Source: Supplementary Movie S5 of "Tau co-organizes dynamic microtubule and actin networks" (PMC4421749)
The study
The authors mix purified proteins, without cells, and film tubulin and actin polymerising together by dual-colour TIRF microscopy, to test what the neuronal microtubule-associated protein tau does to the two kinds of filament. Tubulin is from bovine brain, actin from rabbit skeletal muscle, and tau is recombinant human protein.

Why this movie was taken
It is part of a set comparing tau constructs that lack different regions. Left panel (4R-tau): tau with its N-terminal projection domain and four repeat motifs. Right panel (ΔN-tau): tau lacking the N-terminal projection domain. Green is ATTO-488-labelled tubulin (microtubules); red is Alexa-568-labelled actin (actin filaments); yellow is where the two signals overlap in the image. Both mixtures contain 5 µM tubulin, 0.4 µM actin and 0.7 µM tau protein, at 32 °C. One frame every 5 s; the printed clock (min:s from the start of acquisition) runs from 00:00 to 19:50. Scale bar 10 µm.

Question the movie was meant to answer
How do microtubules and actin filaments grow and arrange themselves over time with each tau form, and does removing the projection domain make any difference?

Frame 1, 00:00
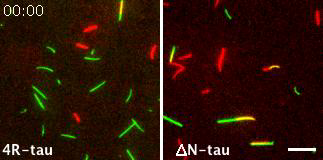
This is a cell-free mixture of three proteins. αβ-Tubulin dimers assemble into stiff, hollow microtubules, and actin monomers into thinner, more flexible filaments; both polymers nucleate slowly and then elongate from their ends. Tau's repeat motifs bind along microtubules, and in other work they promote assembly, stabilise the lattice and also bind and bundle actin, so one tau molecule could bridge the two polymers. The acidic N-terminal domain projects away from the microtubule surface and may set spacing or hinder contacts. Comparing 4R-tau with ΔN-tau tests whether growth, bundling or co-alignment needs that domain.

Nucleation is already under way at clock zero. With 4R-tau, many separate microtubules, mostly 2–6 µm long, lie in varied orientations, and a few short actin structures lie mostly apart from them; only one microtubule, at the field's edge, clearly carries actin signal. With ΔN-tau, fewer microtubules are present, but several overlap actin along part of their length, so coupling evidently does not require the projection domain. The thick, bright actin rods in both mixtures are probably small bundles rather than single filaments. A single field each cannot establish that the mixtures differ, and overlap alone does not prove tau bridging.

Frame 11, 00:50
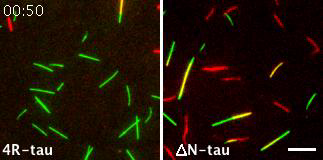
Tubulin is adding to existing microtubules in both mixtures. With 4R-tau, several microtubules lengthen from about 5–6 to 7–8.5 µm, nearly 3 µm/min counting both ends, yet they stay separate and swing about their attachment points. Loose actin rods appear and leave without being held; one brief overlap with a microtubule at 00:25 does not last, whereas the mixed structure at the edge persists.

With ΔN-tau, microtubules and actin stay paired while they pivot and grow, so they behave as attached composites rather than chance crossings. One composite extends from about 8 to 12 µm. In the short curved one, actin initially projected beyond the microtubule; now the two overlap almost throughout, probably because the microtubule grew along the actin, although the actin could have zippered onto it. The roughly 15 µm composite absent at zero is present by 00:10, too fast for polymerisation, so it probably settled from solution already assembled. More free actin is also visible, so pairing is incomplete.

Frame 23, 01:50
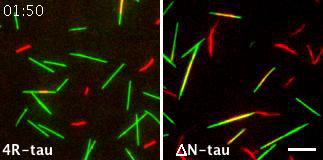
Tubulin keeps adding, and ΔN-tau composites are now forming in view. One actin bundle, joined to a microtubule at a V-shaped contact, lies along it by 01:10; such folding shut fits zippering by many weak tau links. That microtubule then extends beyond the actin. The short curved composite straightens as its microtubule outgrows the actin at both ends, from about 7 to 12 µm, favouring the earlier reading of growth along actin. Another composite gains a flexible actin tail after 01:10, probably captured from solution. Binding is still selective or slow: a free bundle touches a composite tip at 01:30 and leaves. A short microtubule caught at that tip swivels towards alignment, suggesting microtubules can also be linked to each other.

With 4R-tau, many microtubules gain roughly 3 µm, yet remain mostly actin-free. Actin lies along one mid-length at 01:45 and is still there at 01:50, too briefly to know whether it is held, while a rod touches another microtubule's tip at 01:45 and has swung clear by 01:50. Coupling with full-length tau looks rarer, not absent.

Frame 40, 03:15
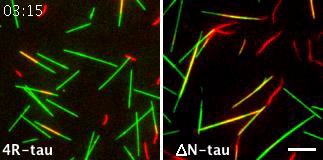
Coupling is now clearly happening in both mixtures, so full-length tau can also hold actin, and the earlier impression that its coupling is rare needs softening. With 4R-tau, the mid-length overlap persists. The rod that had brushed a microtubule's tip docks there by 01:55, a third microtubule gains actin by 02:15, and a rod reaches one more tip at 03:15. The docked rod's protruding end becomes covered as its microtubule lengthens by about 4 µm, so the microtubule probably uses bound actin as a track. Most 4R-tau microtubules remain single and bare while gaining about 3–4 µm, the fastest about 6 µm.

With ΔN-tau, composites are joining into larger assemblies. A free actin filament near one composite at 02:30 meets its bare tip at 02:40 and lies along it by 02:45, far too fast for elongation at 0.4 µM actin. A faint, curved microtubule pairs with actin by 03:00 and straightens. Two actin bundles meet at 02:30, align partly and dock on microtubules with splayed ends, while two neighbouring microtubules merge into one thicker bundle by 03:00. ΔN-tau mixtures thus appear to support actin–actin and microtubule–microtubule links too.

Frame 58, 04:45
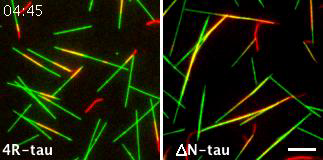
Full-length tau is now capturing actin repeatedly, so the earlier view that its coupling is rare no longer holds. The actin rod at one 4R-tau microtubule's tip swings into line by 03:30. A rod crossing another tip at 03:40 is aligned by 03:45, a third microtubule gains actin by 04:15, and a rod touching the long central one at 04:30 lies along it by 04:35. Contact followed by alignment within 5 s is direct docking of preformed filaments, not elongation. Many microtubules remain bare and mostly straight and separate.

With ΔN-tau, zippering and tracking continue together. A V-shaped pair closes to a narrow angle, while microtubule signal advances along its curved actin tail over about a minute, straightening it. The splayed actin ends gather by 03:30, then become a microtubule-clad link to a neighbouring composite, itself lengthened by actin that crosses its tip at 03:40 and aligns by 03:50, flexing out once more before settling by 04:05. A bent free bundle touches that composite and a microtubule below by 04:40. Actin thus probably guides microtubules into a network.

About six-tenths of the actin area now coincides with microtubules in both mixtures, so the remaining difference may be actin bundle length and supply rather than coupling ability.

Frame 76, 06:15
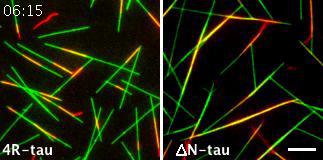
Full-length tau again zippers preformed actin onto a microtubule, this time slowly enough to follow. With 4R-tau, a free actin rod bends and drifts for about a minute, passes a microtubule tip at 05:45 without being held, then touches another microtubule's flank at a shallow angle by 06:00. By 06:15 most of it lies along that microtubule, with only a short tip projecting. One contact followed by rapid alignment suits many weak tau links forming in sequence, and supports the earlier docking interpretation. A short actin piece beside another microtubule at 05:15 lies along it by 05:20, while a microtubule already carrying actin appears by 05:45, probably settling from solution. Bare ends keep extending, one microtubule by roughly 5 µm, mostly from one end, probably the plus end.

With ΔN-tau, a bent actin bundle gathers along its microtubule by 05:00 while remaining joined to a second composite. A splayed microtubule also folds onto the long composite, so its fork has closed by 06:15, consistent with microtubule bundling.

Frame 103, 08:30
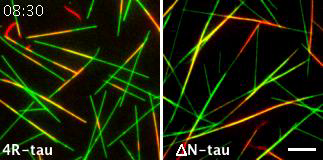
Full-length tau is capturing actin repeatedly, mostly onto microtubule flanks. With 4R-tau, the free rod seen at 06:15 lies along half of a previously bare microtubule by 06:40. Its projecting tip is covered by 08:10, probably because the microtubule grew along it. Another rod touches a microtubule at 07:45 and already lies along it at 07:50, with a small tip still loose for a while. A short actin piece bound by 06:30 has a stub that repeatedly swings out and disappears, and is out again at 08:30, so zippering can stall with part of a filament unheld. At 08:30 a strongly bent bundle lies partly along one microtubule and arcs toward a neighbouring composite, perhaps an early bridge. Another free bundle drifts past unbound.

With ΔN-tau, separate composites are being linked. The microtubule on the hanging actin tail meets the tip of a lower microtubule around 07:00, and by 08:30 they form one nearly straight connection, probably by sliding into alignment as they grow. A forked branch with an actin tip appears by 06:40, and microtubule signal later covers that tip. Some actin remains uncovered. Tracking and zippering therefore occur with or without the projection domain.

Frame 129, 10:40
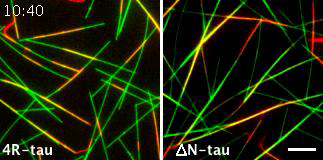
Actin is now joining neighbouring microtubules in both mixtures, so the projection domain is not needed for such links. With 4R-tau, a flexible actin filament is caught at a composite's tip by 09:10, where the previously bare end gains actin at the same moment. Its free end reaches a second microtubule by 09:25 and lies partly along it by 09:35, leaving a short exposed span that persists. The bent bundle seen at 08:30 pulls into a sharper angle and keeps its contacts, supporting the bridge reading. Two long microtubules bow as their ends meet a crosswise composite, probably because growth or held contacts load them.

With ΔN-tau, a thin bare microtubule splaying from a lower bundle abruptly gains actin along its outer part by 08:55. The actin tip projecting beyond it touches the thick composite by 09:15 and stays, so a mixed strand, not actin alone, forms the bridge. Another flexible filament attaches to the thick composite at one end around 09:55–10:15 but is gone by 10:25. A mixed branch grows several micrometres; its tip meets a short microtubule by 08:50, passes it, and reaches another by about 10:00. Its fork with a neighbour opens into a crossing, so lateral microtubule contacts can rearrange rather than only tighten.

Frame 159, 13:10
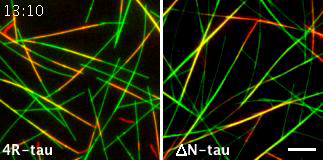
Both networks are gaining actin mainly by capturing preformed filaments, while growing microtubules extend and connect the composites. With 4R-tau, actin coverage on the long upper composite jumps by about 5 µm between 11:50 and 11:55, and a free rod touching another microtubule at 12:10 lies along it by 12:15, extending its short actin stretch. A mixed rod about 15 µm long appears among the upper composites in one 5 s step at 12:20, so it probably settled already assembled; by 12:30 its microtubule end meets the group below, a new cross-link. A loose actin rod pivots in one area for two minutes without aligning, so proximity alone does not guarantee capture. It lengthens only from about 4 to 5 µm, showing how slowly actin elongates here compared with those jumps.

With ΔN-tau, a thick actin bundle touches a microtubule cluster by 11:05, bends there, then straightens by 12:45 with part of it overlapping microtubule signal, consistent with tau-mediated docking. Nearby microtubules lengthen and gather into brighter strands. Elsewhere, microtubule signal advances about 5 µm up an exposed actin strand, roughly 2 µm/min, again fitting growth along actin. Capture and tracking thus continue without the projection domain.

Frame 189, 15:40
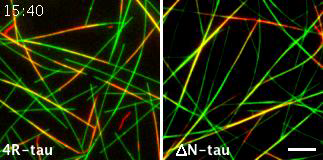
Growing microtubules and tau-held actin are now bending one another. With ΔN-tau, a mixed branch reaches an actin-rich bundle crossing its path around 14:10–14:20. The bundle starts to bow by 14:30, and by 14:40–14:50 the branch curves smoothly into it, with the two signals overlapping around the bend; the bow deepens until 15:40. Many weak tau links, plus growth along the actin, probably turn the stiff microtubule tip; a pull on the actin from outside the field could contribute. The neighbouring microtubule bundle straightens and extends past the same junction, so not every microtubule is diverted. Some links are exchangeable: a faint, actin-bearing strand meets this branch at 13:10, runs to another microtubule's tip by 13:40–14:00, appears continuous with the branch again at 14:30 and 15:20, and ends free at 15:40.

With 4R-tau, a mixed rod appears at a composite's tip by 14:40 and stays, consistent with capture from solution. The loose actin rod still pivots without aligning, probably tethered at one point, while lengthening by about 2 µm, or under 1 µm/min. Bare microtubules keep lengthening, including one that now leaves the field.

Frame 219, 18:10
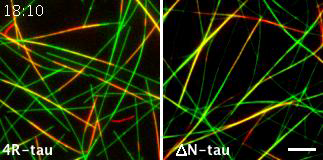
Tubulin is still being added after 18 minutes, while most tau-held contacts persist. With 4R-tau, the free end of one microtubule in the upper group advances steadily by about 6–7 µm, roughly 2.6 µm/min, so growth has not clearly slowed. A free actin rod beside the steep composite at 17:15–17:20 is no longer seen apart at 17:25, when an extra actin-bearing strand lies in its place, suggesting capture within 5 s onto the microtubule there. The other loose rod swings through a wide angle and flexes with little net lengthening. It remains unaligned among bare microtubules, supporting a weak or single-point tether.

With ΔN-tau, microtubule signal spreads over the exposed actin of the diagonal bundle crossing the mixed branch, again consistent with tracking. The branch's sharp curve eases but its contact remains, so the load is redistributed rather than lost. The upper actin bundle kinks slightly over the tip of a composite, which may be pushing it. A short, faint microtubule lies near the long diagonal bundle by 16:50 and is gone by 17:35: ΔN-tau does not retain every neighbour.

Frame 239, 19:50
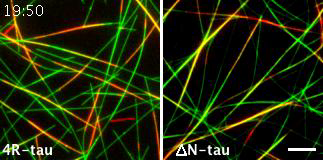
Microtubules still grow in both mixtures, but one ΔN-tau strand fails abruptly. The strand nearest the lower edge loses about 10 µm of its outer, actin-poor part between 18:45 and 18:50, along with the faint actin signal there. That is at least 120 µm/min, whereas tau-bound microtubules shrink at about 7.5 µm/min in another TIRF study (PMC9589210), so breakage or lifting out of the TIRF field is far likelier than catastrophe. The remaining actin-rich piece loses no more than about 2 µm in the next minute; whether actin holds it is a guess. Elsewhere, a microtubule extends outward from the right-hand junction, and a short one beside the long diagonal bundle from 18:30 is gone by 19:45.

With 4R-tau, a stretch of actin about 4 µm long appears at the steep composite's tip between 18:30 and 18:35, joining it to the microtubules above, so filament capture continues. The upper composite's microtubule tip passes about 5 µm beyond the crossing bundle. The loose actin rod folds sharply at 19:00 and is straight at 19:50, still unaligned.

By the end, both mixtures are coupled networks: the projection domain is dispensable for growth, capture and co-alignment, although two fields cannot exclude differences in degree.

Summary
Tubulin and actin form two separate polymers, and tau probably joins them through many weak links. At 00:00 nucleation was already under way: 4R-tau microtubules were mostly bare, while several ΔN-tau microtubules already carried actin. Microtubules elongated at roughly 2–3 µm/min, with no clear slowing of one followed near 18:00. A loose actin rod grew only about 0.5 µm/min, yet actin coverage often rose by several micrometres within 5 s, so preformed filaments were captured. Some contacts zippered shut: a ΔN-tau V-shaped pair aligned by 01:10, and free 4R-tau rods aligned by 04:35 and 06:15. By 04:45 about 60% of the actin area lay on microtubules in both mixtures. Microtubules also extended along exposed actin in both. Composites then met and shared actin-bearing bridges, linking neighbours by 08:30–10:40. From 14:10 to 15:40, a growing ΔN-tau branch and a crossing actin bundle bent each other. By 19:50 both mixtures were coupled networks, though bare microtubules and exposed actin remained, and part of one ΔN-tau strand had vanished within 5 s.

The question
The movie answers largely. With either tau form, microtubules lengthen, capture and align with actin, and build mixed networks (03:15, 08:30, 13:10, 19:50), so the projection domain is not essential for these behaviours. ΔN-tau showed more composites at 00:00 and more conspicuous merging of microtubules and actin bundles by 03:15, but 4R-tau had caught up in actin overlap by 04:45. Whether the domain changes speed, bundle thickness or spacing is unresolved: each condition has one field, the starting actin supply differs, and TIRF cannot resolve spacing within bundles. This movie lacks a tau-free mixture; in the study's companion movies without tau (S2) or with tau keeping one or no repeats (S6), actin overlaps microtubules about as little as chance crossing predicts, which supports tau's repeats as the link.

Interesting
Microtubules extend along exposed actin, straightening curved ΔN-tau tails (01:50–04:45). Bound actin may guide growing tips. I am fairly confident of the advance, less so of guidance, since sliding could contribute. Speckled tubulin and surface-anchored actin, with and without tau, would separate growth from sliding.

One ΔN-tau strand loses about 10 µm of actin-poor length between 18:45 and 18:50, over ten times faster than tau-bound microtubules shrink in another study (PMC9589210). It probably broke or lifted off the surface, perhaps where little actin reinforced it. I am confident it was too fast for ordinary depolymerisation, but not of the cause: this is one event. Faster frames with widefield imaging, scoring breaks against actin coverage, would test this.

A loose 4R-tau actin rod stays among bare microtubules from about 11:00 to 19:50, pivoting, folding and growing from about 4 to 8 µm without aligning. Capture may need a shallow contact angle, freedom to rotate or enough local tau. The failure to align is clear, the cause speculative. Labelled tau, with contact angle and outcome scored over many encounters, would test this.

